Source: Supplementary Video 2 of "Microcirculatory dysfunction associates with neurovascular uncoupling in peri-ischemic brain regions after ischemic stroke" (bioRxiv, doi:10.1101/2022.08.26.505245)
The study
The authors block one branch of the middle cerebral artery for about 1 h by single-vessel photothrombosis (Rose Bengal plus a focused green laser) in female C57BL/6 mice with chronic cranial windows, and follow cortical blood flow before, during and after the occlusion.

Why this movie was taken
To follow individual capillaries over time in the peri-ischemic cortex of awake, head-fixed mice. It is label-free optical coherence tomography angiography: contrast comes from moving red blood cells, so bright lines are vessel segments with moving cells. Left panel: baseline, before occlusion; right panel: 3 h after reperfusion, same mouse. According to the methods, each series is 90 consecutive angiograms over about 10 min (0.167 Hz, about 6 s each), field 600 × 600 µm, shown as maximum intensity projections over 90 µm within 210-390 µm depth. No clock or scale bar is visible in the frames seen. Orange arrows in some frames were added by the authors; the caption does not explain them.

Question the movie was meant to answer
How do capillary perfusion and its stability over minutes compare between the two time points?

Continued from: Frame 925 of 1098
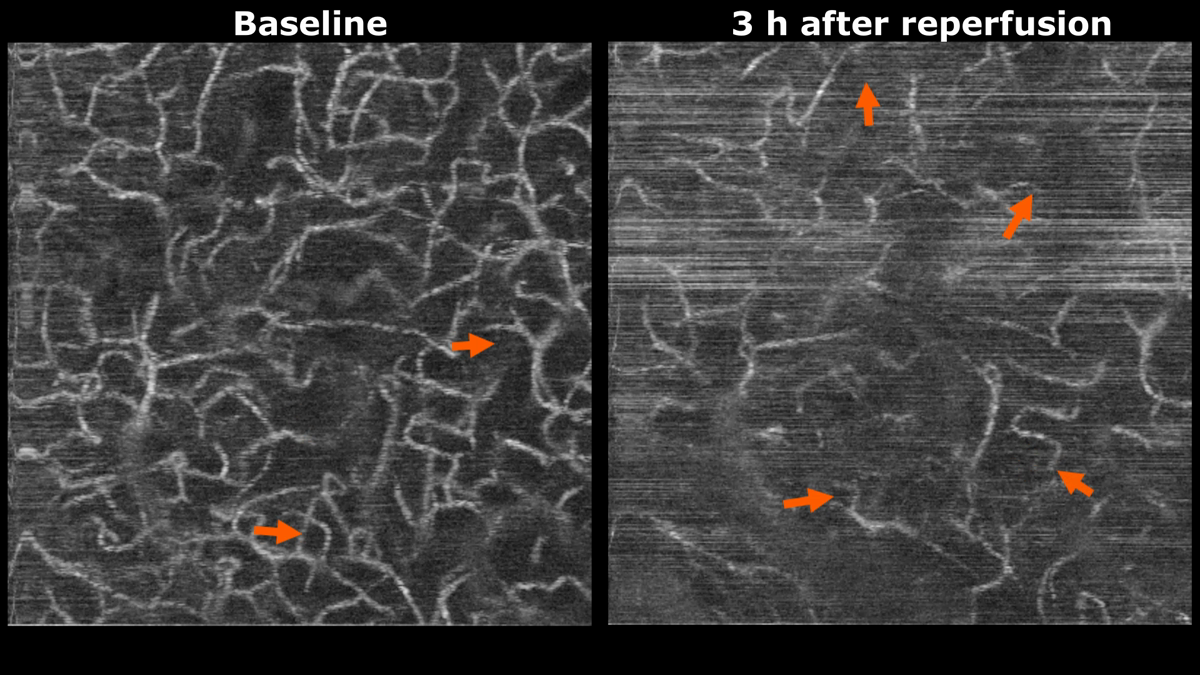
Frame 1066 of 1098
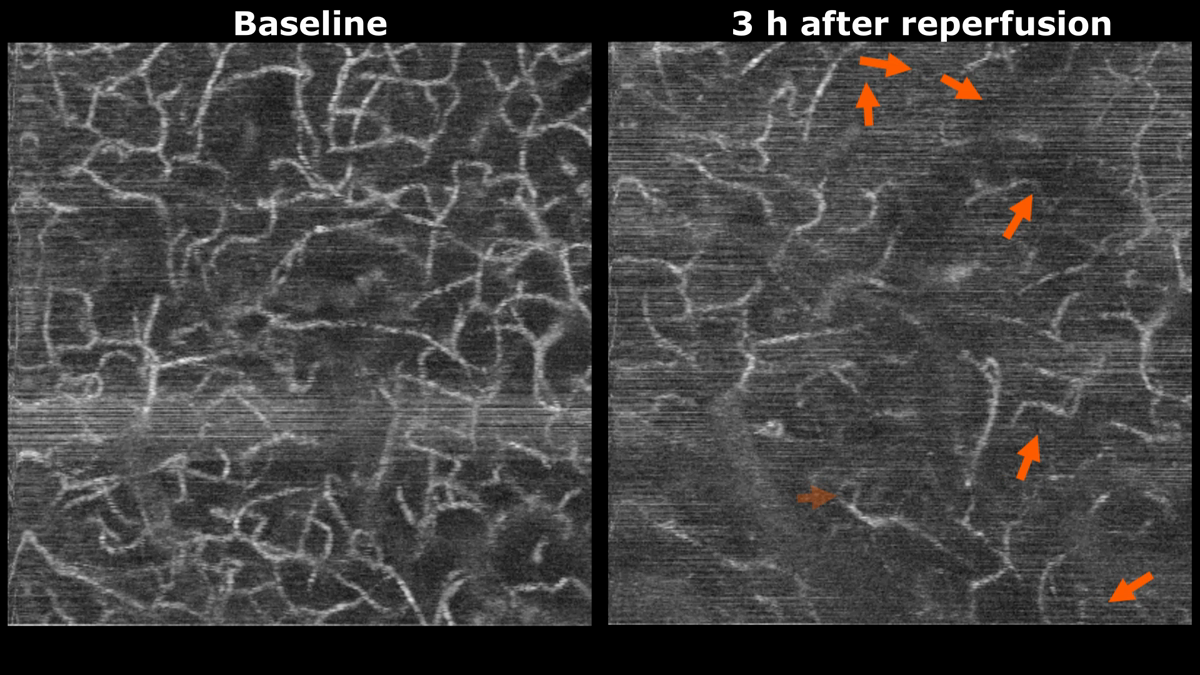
Red cells return to the link between zigzag and curve, and the zigzag's tail empties by the next angiogram, so the two connections again change at nearly the same time but in opposite directions. The link then stays open through the rest of this interval, probably about a minute, but the tail shows only faint beads and the lower bend finally empties too. While the bend still carried cells with no visible exit, some outlet was probably passing too few cells to detect, so sparse traffic contributes alongside plugging.

The long oblique capillary goes dark for probably about 20 s, refills from its trunk end and then holds patchy flow. Its inlet is probably at the trunk, where plugs could release. Near the top, the arch opens to the vertical capillary for about two angiograms and closes again. The vertical capillary keeps its flow for most of the interval, then becomes a faint trace and vanishes. The slanted capillary stays perfused, so this is a renewed local failure. Lower down, the oblique link to the branched vessel is clearer.

At baseline, marks come and go in a connected mesh. A motion band crosses it at the end, so the gaps there are not stalls.

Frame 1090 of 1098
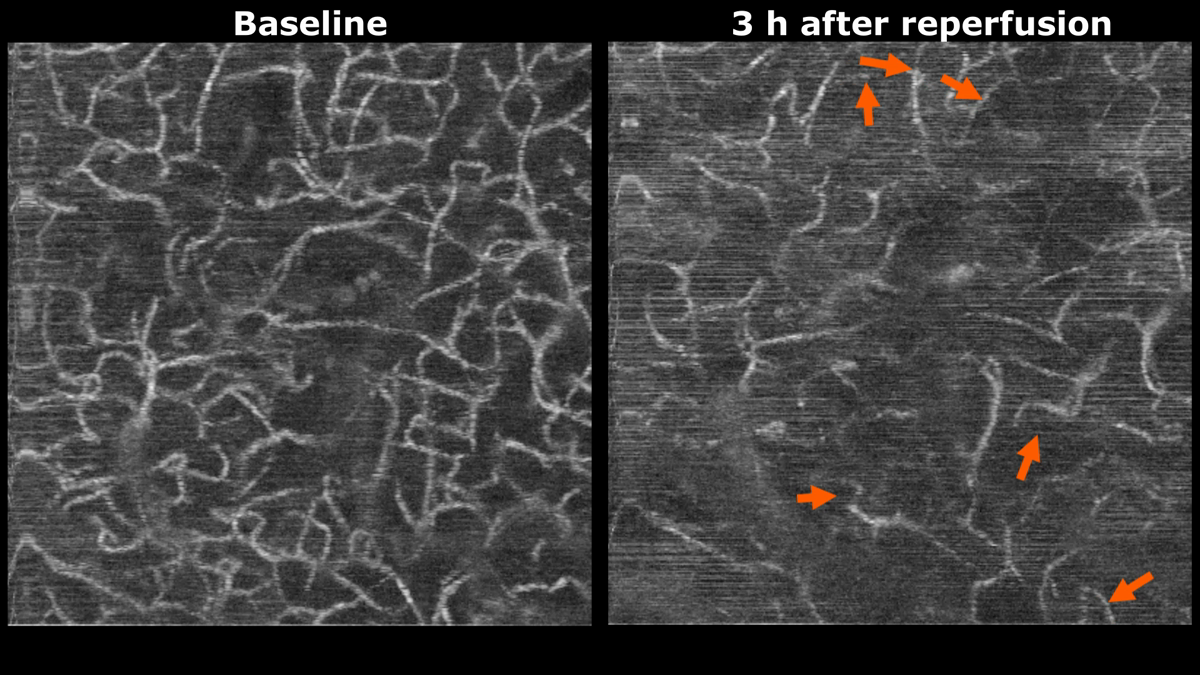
Red cells return to the vertical capillary near the top of the reperfused bed in the only new angiogram here, so its latest disappearance was a brief, reversible stall. The neighbouring U and the segments above it refill at the same time while the arch stays almost empty, which fits a shared supply independent of the arch. A short capillary near the lower edge also gains flow. No comparable loss is clear in this step, so a brief rise in supply to these branches is possible. The zigzag keeps its link to the curve, but its lower bend remains empty.

Near the end of the series, wide areas remain without detectable flow, and the perfused length is about what it was in the first angiogram. The bed has not settled into stable perfusion, and plugging and sparse traffic remain hard to separate.

At baseline, the motion band clears to reveal a well-connected mesh, confirming that the gaps it hid were not stalls. Baseline interruptions stay scattered, whereas after reperfusion perfusion is both reduced and unstable.

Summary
Cortical capillaries form a looped mesh that carries red cells in near single file, so a blocked segment can often be bypassed. At baseline, moving cells trace a nearly complete network throughout. The movie shows 73 distinct angiograms, about 7 min at 6 s each, although the methods describe 90. The sites that lose signal are scattered and change, and most neighbours stay perfused.

Three hours after reperfusion, flow is already sparse in the first angiogram and many routes are fragments. Local routes then fail and recover, often between angiograms. The arch near the top opens and empties repeatedly and carries cells less than half of the time. The long oblique capillary breaks up by about 2.5 min (frame 376), reopens, and later stays dark for about 70 s before refilling (by frame 925). The vertical capillary stalls for about 48 s (frames 721-796) and returns with the arch (by frame 871). The zigzag beside the loop-topped capillary changes connections. At about 7 min (frame 1090), the vertical capillary carries cells again but wide areas remain dark.

Reversibility shows that these tubes can reopen. Transient plugs, narrowed lumens, low pressure and sparse red cells all remain possible causes.

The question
Capillary perfusion is both lower and less stable 3 h after reperfusion. The network that ever shows flow is about one third to one half as long as at baseline, depending on the detection threshold, and it is no longer at the end than at the start (frames 1 and 1090). Among segments that do carry flow, about 1% of observations are dark at baseline against roughly 4-11% after reperfusion. About one segment in eight loses signal at least twice at baseline, against about half afterwards. Frames 376, 571, 721, 871 and 925 show this, as the arch, vertical capillary and long oblique capillary lose and regain flow.

The movie answers clearly for this field, but only partly in general. It shows one mouse without a sham control. Motion bands and stronger background can hide weak flow, and missing signal cannot separate stalled cells from plasma-only flow or very few cells. The cause is not shown.

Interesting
Certain capillaries fail repeatedly, notably the arch and long oblique capillary (frames 286-1066). In other mouse cortex a subset of capillaries also stalls consistently, and adherent neutrophils are a suggested reason (PMC10495839). In a mouse clot model, neutrophils made up about half of the capillary stalls around the infarct (PMC8787127). Narrowed lumens or weak pressure drops could also explain it here. Recurrence is clear; the cause is uncertain. Two-photon imaging of the same segments with labelled leukocytes, platelets and pericytes could identify it, followed by neutrophil depletion or pericyte relaxation.

Linked segments sometimes change together and sometimes apart. The bent branch kept receiving cells near the trunk while the long oblique capillary, from the same origin, stayed dark (frames 766-886), so one outlet of a junction can stall alone. I am moderately confident of the switching, but not of rerouting. Measuring red-cell flux in all branches of a junction, while briefly blocking one, would test this.

Some areas stay dark throughout, while a beaded line appears at frame 796. Dark tubes might carry plasma without red cells, which would limit oxygen delivery despite open lumens; in awake mice some single stalls already make local tissue hypoxic (PMC12340613). This is speculative, since beading may reflect sampling. Intravenous fluorescent dextran with red-cell tracking and oxygen measurements could distinguish plasma flow from complete stalls.

